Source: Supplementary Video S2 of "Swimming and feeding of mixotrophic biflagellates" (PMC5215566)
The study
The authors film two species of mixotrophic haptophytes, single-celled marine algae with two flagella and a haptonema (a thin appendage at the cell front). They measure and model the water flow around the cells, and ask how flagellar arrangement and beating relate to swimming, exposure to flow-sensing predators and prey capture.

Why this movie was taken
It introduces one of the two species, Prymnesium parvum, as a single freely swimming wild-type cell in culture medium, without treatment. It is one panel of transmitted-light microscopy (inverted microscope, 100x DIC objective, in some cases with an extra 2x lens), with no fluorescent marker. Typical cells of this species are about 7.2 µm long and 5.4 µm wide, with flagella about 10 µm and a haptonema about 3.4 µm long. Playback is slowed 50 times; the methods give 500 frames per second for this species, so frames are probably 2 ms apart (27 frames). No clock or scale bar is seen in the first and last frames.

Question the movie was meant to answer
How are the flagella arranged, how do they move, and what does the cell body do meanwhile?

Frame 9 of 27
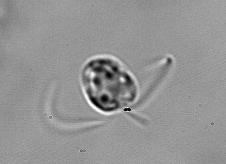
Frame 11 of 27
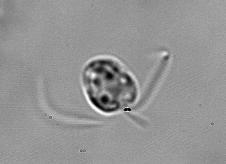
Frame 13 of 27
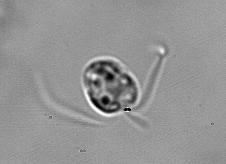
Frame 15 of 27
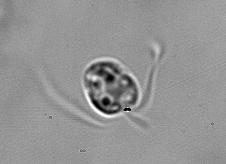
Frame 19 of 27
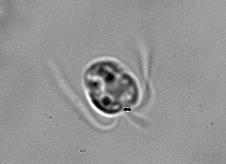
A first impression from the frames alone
The cell may roll or pitch out of plane during the power stroke and not roll back within the beat. Seen: early on, the posterior flank side holds separate bright patches. From about frames 13-17 they become one bright hook-shaped band, which persists to frame 27. Over the same time the bright granule on the spotted side dims. The round dark inclusion near the notch stays sharp. A flat rotation of a few degrees would turn this pattern without redrawing it. Inference: the optical section through the cell has changed, probably because the body rolled about its long axis or pitched. The change comes mostly during the sweep and has not reversed when the flagella return nearly to their starting shapes, so each beat could leave a net roll. Repeated rolls could turn the small in-plane turn into a helical path. The notes left rolling unresolved; this may be its visible trace. Vertical drift of the whole cell, or movement of plastids or vesicles inside it, could also contribute.

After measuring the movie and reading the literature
Alga's body may rock with each flagellar stroke
In one filmed Prymnesium cell the interior changes appearance during a flagellar beat and goes most of the way back, probably because the body tilts out of the viewing plane, although bobbing through focus is not excluded.

Two tests that would settle this cannot be run: there is no focal series, and S2 holds one cell and one beat. The repeat in S4 was tested and is not clean.

What is seen is firm. A Prymnesium parvum cell sweeps two flagella back, and its interior redraws itself. After each frame was moved and turned to match the others, frames 6 and 21 still differed strongly (r=0.58; neighbours mostly 0.96-1.00). A granule near the spotted flagellum dims by a third, a dark mark on the other flank shifts about 5 px, and a round inclusion stays.

The first reader thought the change was not reversed. Mostly it is. The leading pattern, 92% of the variance, is lowest at frame 6, highest at frame 22 and on its way back at frame 27. Frame 27 matches frame 1 in the flank flagellum; 31-38% of the change then remains. Phase error of a frame or two could explain some of it, and one beat cannot prove a net turn. At 500 frames per second this beat lasts 52 ms, twice Table 1, so either the cell was slow or the frame rate differs.

The best reading is that this cell rocked out of plane and back: flanks change differently, marks shift in opposite directions, and rim contrast changes with opposite signs on two sides. Against it, the posterior rim follows the interior pattern closely (r=-0.96), the flank mark fades midway as objects crossing focus would, and no rotation axis emerges. I therefore put rocking at about one half and focus change alone close behind.

The other P. parvum movie recurs near its 25 ms beat (autocorrelation +0.33 at lag 12; background about zero). But its rim contrast also oscillates at that period (+0.61), which suggests bobbing, and removing the cell's displacement and rotation removes the peak (-0.17), a test that cannot decide because these are beat-locked. Neither P. polylepis movie shows a beat-locked change: the stuck cell is unchanged and the free cell changes slowly without a beat peak.

The source paper neither reports nor plots this; its models are symmetric and leave body rotation as an outlook. In Chlamydomonas, rotation one way in the power stroke and back in the recovery stroke, with slow net roll, is already described. At most this is a possible haptophyte example in one cell, worth longer or multi-plane recordings.

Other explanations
1) Bobbing or drifting through the roughly 1 um focal plane, alone (about 38%). FOR: in S4 the rim contrast itself oscillates near the beat period (autocorrelation +0.61 at lag 12) and falls from 77 to 46; the S2 rim also changes. AGAINST in S2: opposite rim signs and opposite mark shifts. Tilt and bobbing may both occur.
2) Net roll each beat without reversal, as first written (about 4%): the S2 change is mostly undone at matched flagellar position.
3) Organelles moving inside (about 5%): several marks change together and mostly reverse in one beat, but no test excludes it.
4) Registration, flagellar halo, compression or camera specks (about 3% in S2). The stuck cell S1 with beating flagella keeps r>=0.998, but it is another species, does not move and so does not test registration. In S4 registration does matter: regressing out displacement and rotation turns the lag-12 peak from +0.33 to -0.17; these are beat-locked themselves, so this test cannot decide.
Haptonema: its dark line widens from about 3.9 to 6 px and stays wide at frame 27; tilt or its own bending.

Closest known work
Nearest paper opened: PMC7617974. Chlamydomonas flagella beat out of plane; a free cell is stated to rotate clockwise in the power stroke and counterclockwise in the recovery stroke, with net roll of 1-2 Hz. Same: back-and-forth turning per beat with a possible smaller net turn. Differs: green alga, flagella of held cells plus a model; here body interior of one free haptophyte, rotation inferred. Left as new: only a possible haptophyte example.
PMC5215566 (source, opened): same movies, no body rotation.
PMC4354980 (search listing only): mouse sperm roll tied to the beat.
PMC6398456 (search listing only): haptonema coiling, not body roll.
No haptophyte body-rocking paper appeared in searches 22, 28, 30, 33; this is not an exhaustive search.

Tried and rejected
Ellipse fit of the outline gave no output. Automatic long-axis segmentation failed. Rim-only registration was pulled by passing flagella. Two edge marks jumped in tracking and were dropped. S4 with camera specks removed: lag-12 value unchanged (+0.33); with rim contrast regressed out: +0.24 at lag 12, +0.28 at lag 13; with displacement and rotation regressed out: -0.17. S3 at full rate: autocorrelation at most +0.09 over lags 26-60, expected beat 30 frames, so no beat-locked change. My earlier statement that the S2 halo was steady is withdrawn.

